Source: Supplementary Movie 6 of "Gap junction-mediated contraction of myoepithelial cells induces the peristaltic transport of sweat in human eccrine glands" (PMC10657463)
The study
The authors isolate live eccrine glands from human postoperative skin, stain them, film them ex vivo by 3D confocal microscopy, and test how drugs that act on acetylcholine receptors and other targets affect them.

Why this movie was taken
It is the control, without inhibitor, for a companion movie in which the gland is pretreated with atropine, a muscarinic receptor blocker. Pilocarpine (10 mM), a cholinergic agonist, is added during filming, at 10 min in the matching figure; it is not stated that the movie clock has the same zero. Nuclei are labelled with Hoechst 33342; the matching figure shows the secretory duct. Left: original nuclear image. Right: the starting image in green overlaid with the current time point in magenta; white means the two overlap, separate green and magenta mean they do not. The printed clock, apparently min:s, runs from 01:00 to 24:00. The matching figure gives a temporal resolution of 30 s. No scale bar is visible.

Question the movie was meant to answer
Do the nuclei of the gland change position during the recording with pilocarpine, and if so when, where and in which direction?

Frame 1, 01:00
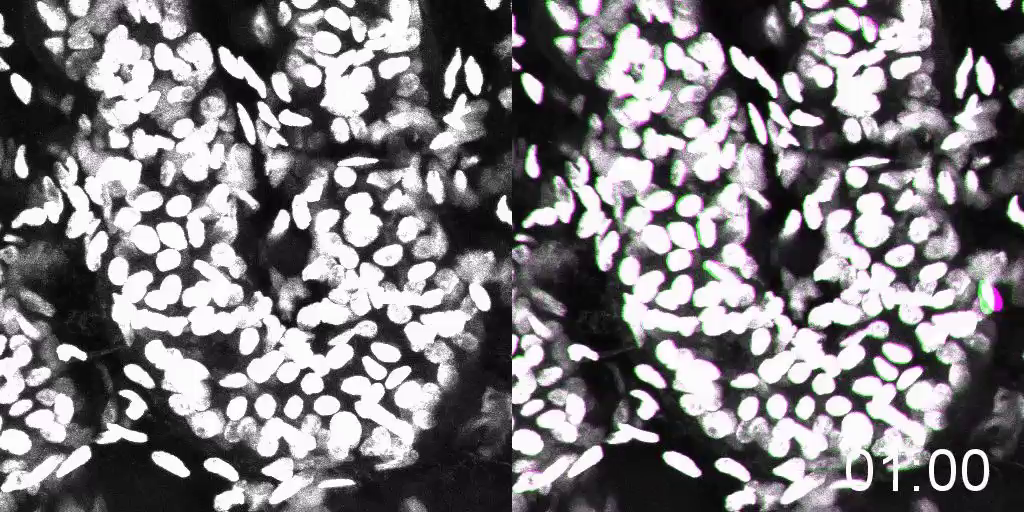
The gland is essentially at rest: almost every nucleus still overlaps its starting position, so the tubule is neither shortening nor bending measurably. The tissue is a piece of the eccrine coil, where a tube folds back on itself. Hoechst marks only DNA, so cell types must be inferred. The crowded oval nuclei within the tubule are probably mostly secretory epithelial cells, while the slender ones along its margins and in the gaps could be myoepithelial cells or stromal cells such as fibroblasts and endothelium.

In life, sympathetic nerves release acetylcholine onto muscarinic receptors, mainly M3. Calcium then rises, driving chloride and fluid secretion in the secretory cells and actomyosin contraction in the myoepithelial cells wrapped around the tube. Pilocarpine bypasses the nerve and activates these receptors directly. Contraction should therefore carry neighbouring nuclei together, making the nuclei position markers for tissue movement, though they cannot report secretion itself. Without atropine, this control tests the intact response.

One nucleus at the outer edge of the bend is already displaced outward while its neighbours stay put, which suggests a loose or independently moving cell rather than gland contraction. Faint offsets along one limb are too small to separate from slow drift.

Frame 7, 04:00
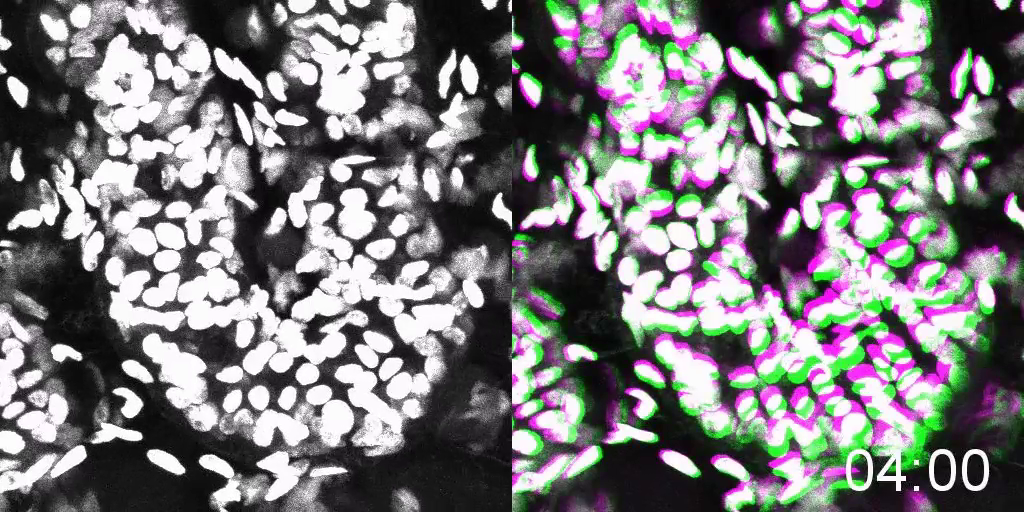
The coiled tubule has begun to deform, with parts of it drawing toward one another. By 02:00 nuclei in the bend are slightly offset, and by 04:00 they have travelled about two-thirds of a nuclear width toward the concavity, a little faster each minute. Nuclei in the far part of the adjacent limb move the opposite way, toward the bend, while those midway stay nearly in place along the limb. Most slender stromal nuclei just outside the bend follow inward only about a quarter as far. Everything, stroma included, also slides sideways by about a quarter of a nuclear width, a shared drift of the explant or stage. Drift cannot produce the converging part, which suggests shortening of the tube.

Myoepithelial contraction is the likeliest cause: actomyosin in these elongated cells, which in human glands lie lengthwise along the secretory tube (PMC5479532), would pull the attached epithelium along over minutes. Swelling or a tilt through the focal plane could contribute. Because the clock's zero is uncertain, this onset cannot yet be assigned to pilocarpine.

The outer nucleus I called independent has since moved inward with its neighbours, so it is probably attached to the gland.

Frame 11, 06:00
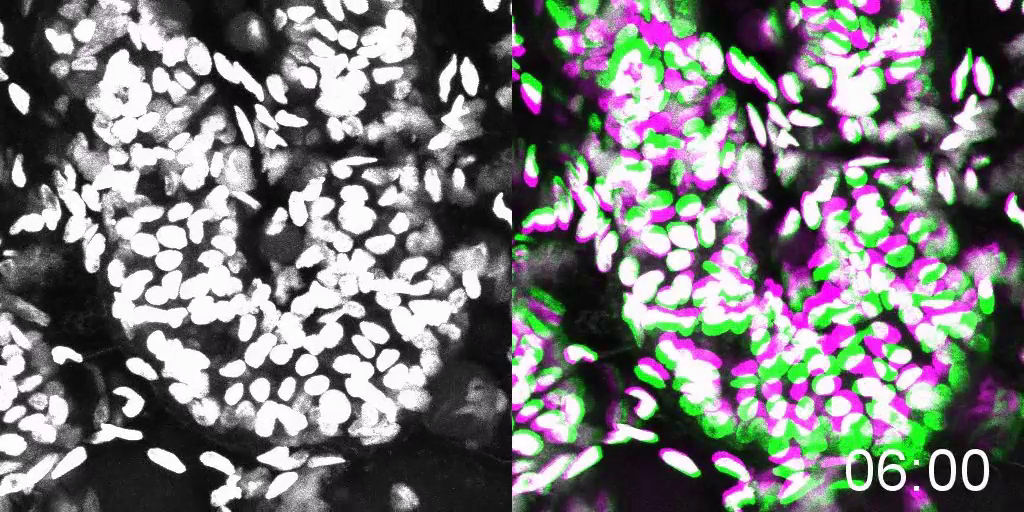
The gland keeps shortening, in a slow, sustained way rather than as a twitch. Nuclei in the bend advance about equally in each minute, still toward the concavity, while those in the far part of the limb that was already shortening travel further toward the bend. The nearly stationary point between them remains midway along that limb, which strengthens the case for tube shortening.

The bend's nuclei keep their neighbours as they move, so the epithelium is being carried as a connected sheet, with no sign of individual cell migration. The slender stromal nuclei just outside the bend hardly follow, and the gland edge is drawing away from them. Sustained myoepithelial tension, transmitted through cell junctions and basement membrane, would probably do this; passive relaxation or tilting of the explant is not excluded.

If the clock shares the figure's zero, this movement precedes pilocarpine and would have to be spontaneous or mechanical.

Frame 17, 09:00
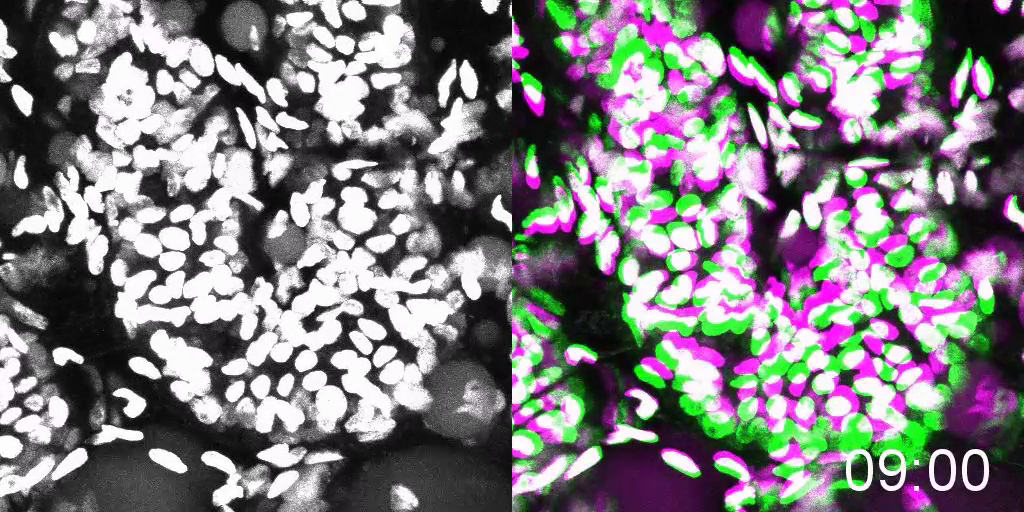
The gland's shortening brakes and then stalls, leaving the tissue in a deformed shape. Nuclei in the bend cover about another quarter of a nuclear width toward the concavity, mostly by 07:00, and do not advance between 08:00 and 09:00; they keep their neighbours throughout. The far part of the limb also comes to rest shifted toward the bend, turning back by less than a tenth of a nuclear width, so there is no real recoil. Myoepithelial tension that has come into balance with the resistance of epithelium and matrix could produce this slowing to a plateau, but so could an explant that has finished settling, and the time course alone does not separate them. If the clock shares the figure's zero, all of this precedes the drug.

Meanwhile, smooth rounded bodies outside the tubule brighten together, most sharply after 07:00. These are probably lipid-filled adipocytes or free lipid droplets, common around the sweat coil, gradually accumulating dye; a focus shift could contribute. Their signal should not be read as DNA or secreted sweat.

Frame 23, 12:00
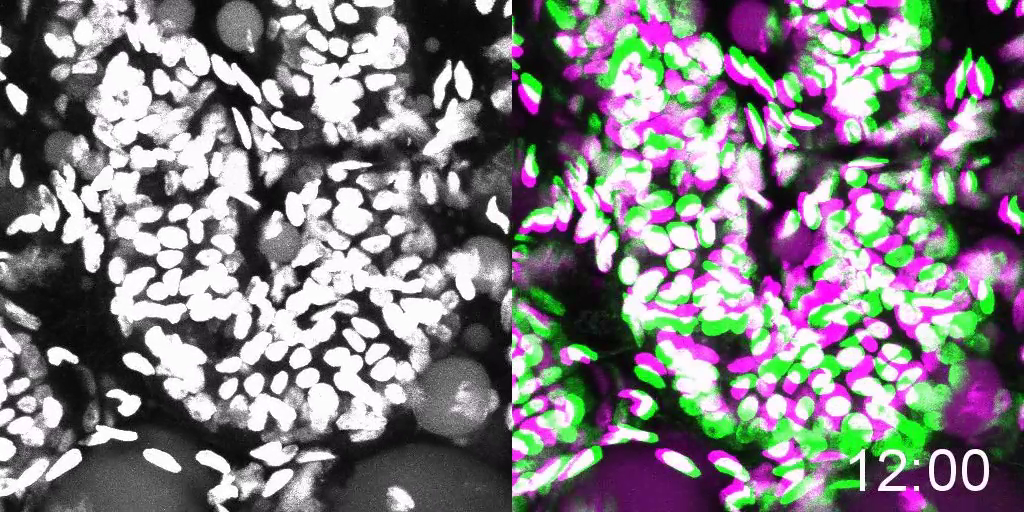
The whole piece of tissue drifts sideways, roughly across the direction of shortening, while the gland largely holds its deformed shape. The drift has begun by 09:00 and runs at a nearly even pace through 12:00, adding up to about a third of a nuclear width. Epithelial nuclei, stromal nuclei outside the tubule and the rounded, probably lipid-filled bodies share it, and cells at the bend's outer margin dim at 11:00 and 12:00 as though leaving the focal plane. Such shared movement points to the explant or stage being carried as a block, since myoepithelial shortening should draw regions of tubule together.

Under the drift, a slow convergence has resumed. The bend creeps inward by about a sixth of a nuclear width in three minutes, and a neighbouring tubule segment beyond a strip of stroma moves toward the bend by about the same amount.

If the clock shares the figure's zero, pilocarpine arrived at 10:00. The drift started before then, so adding fluid cannot have begun it. The faint convergence is slow and of uncertain onset, so it is a possible but weak candidate for a cholinergic response.

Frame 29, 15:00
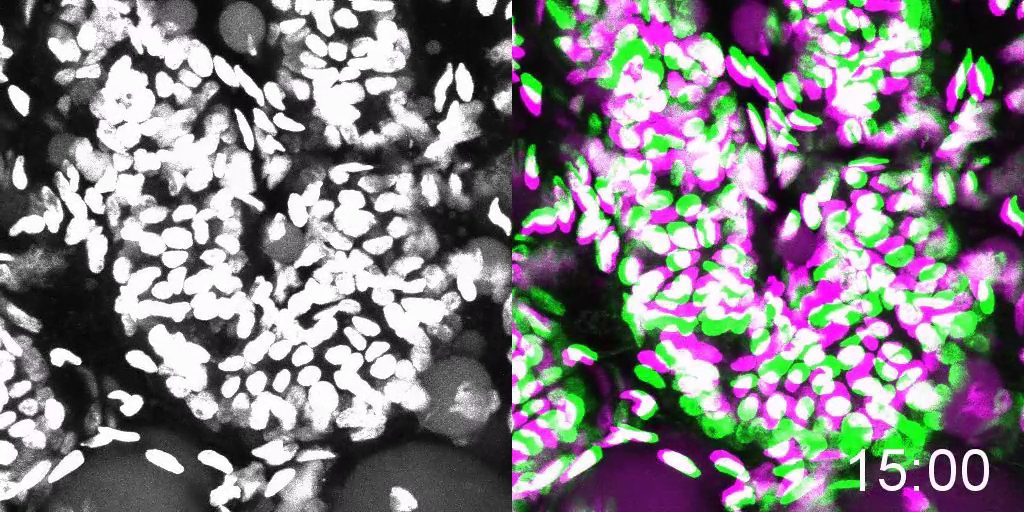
The tissue swings back sideways while the gland keeps compacting very slowly. After 12:00 the shared drift stops and then reverses, so by 15:00 epithelium and stroma alike have moved back. One limb and the slender stromal nuclei on its outer flank travel furthest, up to a third of a nuclear width, and most of this is the shared swing. The dimmed cells at the bend's outer margin brighten again, consistent with the specimen rocking slightly through focus.

Within the gland, the bend moves inward by only about an eighth of a nuclear width, and the neighbouring tubule segment comes toward it by about a quarter. Nuclei keep their neighbours as they draw slightly closer, which fits weak sustained tension but also slow settling.

If pilocarpine arrived at 10:00 on this clock, no strong contraction has followed within five minutes. In this study's high-speed recording of another gland, the tubule is visibly deformed within a minute of pilocarpine and contraction peaks about two minutes after it. Here, slow drug penetration, tension already present or stiff surroundings could mask such a response. If the clock has another zero, the earlier shortening could have been the response and this its sustained phase. Secretion could be under way without moving nuclei.

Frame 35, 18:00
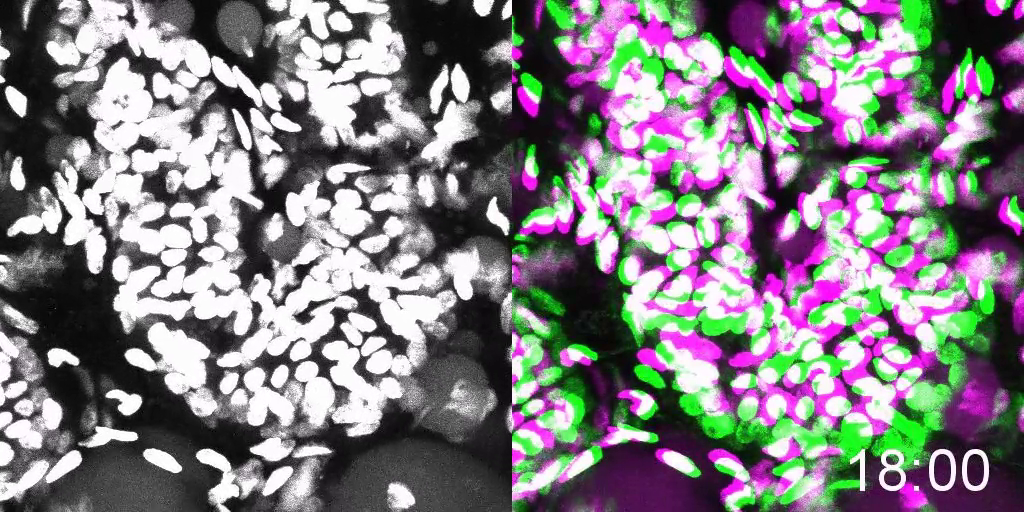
The bend moves inward faster than at any time since the early shortening slowed, covering about a quarter of a nuclear width toward the concavity in three minutes and speeding up slightly each minute. Its epithelial nuclei keep their neighbours, so the sheet is still carried as a unit. Most slender stromal nuclei just outside follow inward by a third as much or less, so this part belongs to the gland. The whole specimen is also drifting sideways again, stroma and gland together, and that component is a swing of explant or stage.

At the bend's outer margin, against a probable adipocyte, a bright cluster of nuclei dims from 17:00 and resolves into separate rounded ones. The same cells dimmed at 11:00 to 12:00 and recovered by 13:00, each time during a sideways swing in this direction, so they are probably rocking through the focal plane. Loss of DNA or cell death would not behave this way.

On the figure's clock this is up to eight minutes after pilocarpine. The inward creep could be a weak, slow myoepithelial response or continued settling; there is still no abrupt gland-wide contraction.

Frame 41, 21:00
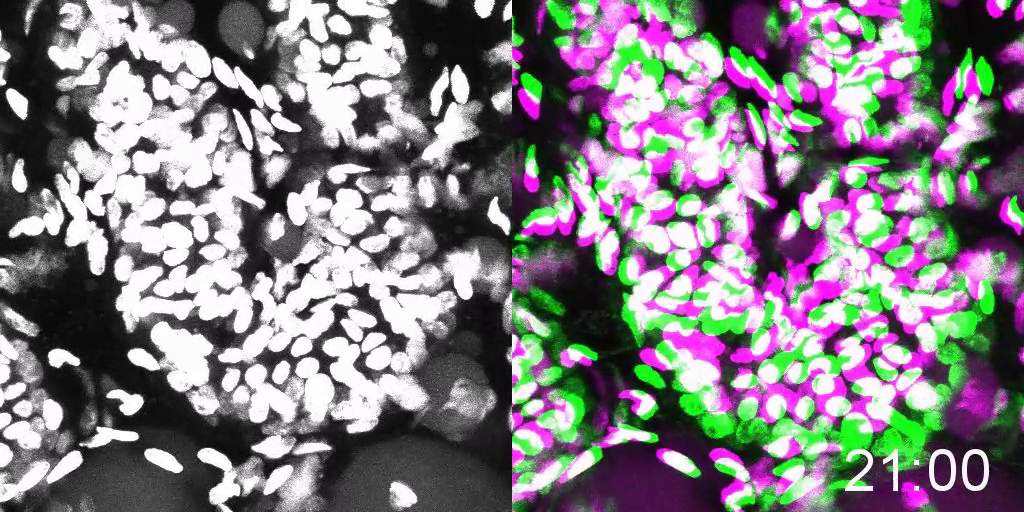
The gland goes on compacting slowly. Epithelial nuclei in the bend advance almost a further quarter of a nuclear width toward the concavity, a little more slowly after 19:00, while the far part of the limb and the neighbouring tubule segment each come toward the bend by about an eighth. Nuclei keep their neighbours, and most stromal nuclei outside the bend hardly follow inward, so I see neither recoil nor a new abrupt contraction.

From 19:00 the whole specimen swings back sideways, as it did after 12:00, and the dim cluster at the outer margin beside the probable adipocyte is bright again by 20:00. Its dimming was therefore temporary, which supports movement through focus over cell loss.

Continued convergence would fit myoepithelial cells slowly winning against the elastic epithelium and matrix, but a settling explant could look the same. On the figure's clock, pilocarpine has now been present for about eleven minutes. Without relaxation or a washout, nuclear positions alone cannot distinguish sustained cholinergic tone from a lasting mechanical rearrangement, and they do not tell us whether the secretory cells are releasing fluid.

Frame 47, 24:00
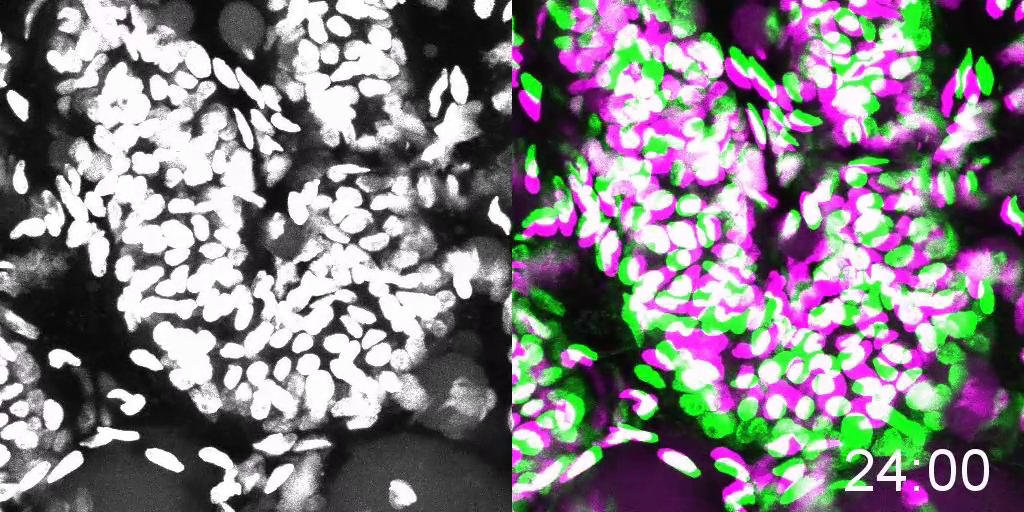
The gland ends the recording still shortened and nearly at rest except in the bend. From 21:00 to 24:00 the bend's epithelial nuclei creep inward by another fifth of a nuclear width, while the upper parts of the limbs have almost stopped and most stromal nuclei outside the bend barely move inward. There is no relaxation, as expected if tension, held by myoepithelial cells or locked in mechanically, still slightly exceeds the resistance of epithelium and matrix.

Across the movie, the nuclei do move. The bend and the far part of one limb converge from about 02:00 to 08:00, stall briefly, then keep converging several times more slowly to the end. A sideways sway of the whole specimen, repeating about every six to seven minutes, is superimposed and is not gland contraction. The visible area of this part of the gland falls by about a fifth. In the study's atropine-pretreated recording, the same kind of measurement gives less than 1%, although a similar faint sway is present there. That contrast favours a muscarinic cause for the convergence, with two cautions: it is a different gland, and on the figure's clock the fast phase would come before pilocarpine.

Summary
In the sweat coil, acetylcholine acts on muscarinic receptors to drive fluid secretion and contraction of the myoepithelial cells around the tube. Contraction can pull the attached epithelium, so Hoechst-labelled nuclei report tissue movement but not secretion. At 01:00 the gland is almost at its starting shape. By 06:00 the bend has moved more than one nuclear width toward its concavity while the far part of one limb has moved toward the bend, consistent with shortening. This movement peaks near 06:00 and stalls between 08:00 and 09:00. From about 09:00 to 24:00 the tubule converges again, several times more slowly, taking the bend almost another nuclear width inward without recoil. The gland's visible area falls by about 10% by 06:00, 14% by 09:00 and 22% by 24:00. Independently, gland and stroma sway sideways together about every six to seven minutes, which is explant or stage movement. Myoepithelial tension probably caused the convergence, but settling, swelling or tilt could contribute.

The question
Yes, the nuclei change position. Between about 02:00 and 08:00, those in the bend move toward its concavity and those in the far limb move toward the bend, with little movement along the limb midway. A slower convergence in the same directions runs from about 09:00 to the end, fastest in the bend between 15:00 and 20:00. The sideways offsets, including those at 12:00, are shared with the stroma and should be discounted. The movie alone does not establish that pilocarpine caused this. In the study's atropine-pretreated and nicotine recordings, the same measurement shows less than 1% change in area, so the convergence is not a routine effect of imaging, and a muscarinic cause is favoured. These are single recordings of other fields. If the clock matches the figure's, the fast phase precedes the drug, leaving only the slow phase as a candidate response; if not, the fast phase could be the response. The clock zero would settle this.

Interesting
1. Round bodies around the coil brighten together from about 07:00 and peak near 12:00; some then fade by a third or more while others hold. They are probably adipocytes or lipid droplets taking up dye and later losing or bleaching it (moderate confidence), though a focus change could contribute. A neutral-lipid stain, z-stacks and a drug-free recording would test this.

2. The bend draws away from most slender stromal nuclei just outside it, which follow inward only about a quarter as far. The gland may be only loosely coupled to nearby stroma. I am fairly sure of the relative motion, less of its cause. Collagen imaging, traction measurements and a myosin inhibitor could test coupling and active force.

3. Nuclei become more crowded, with the area of one limb falling by about 17% and of the bend by about 25% by 24:00. The epithelium could be compressed, or deeper cells could have entered focus; cells at the bend's outer margin dim and recover with the sideways sway, so some movement through focus is likely. I am confident of the crowding in this plane, less of true compression. Tracking nuclei in 3D with membrane and lumen markers would distinguish these and show whether the lumen narrows.

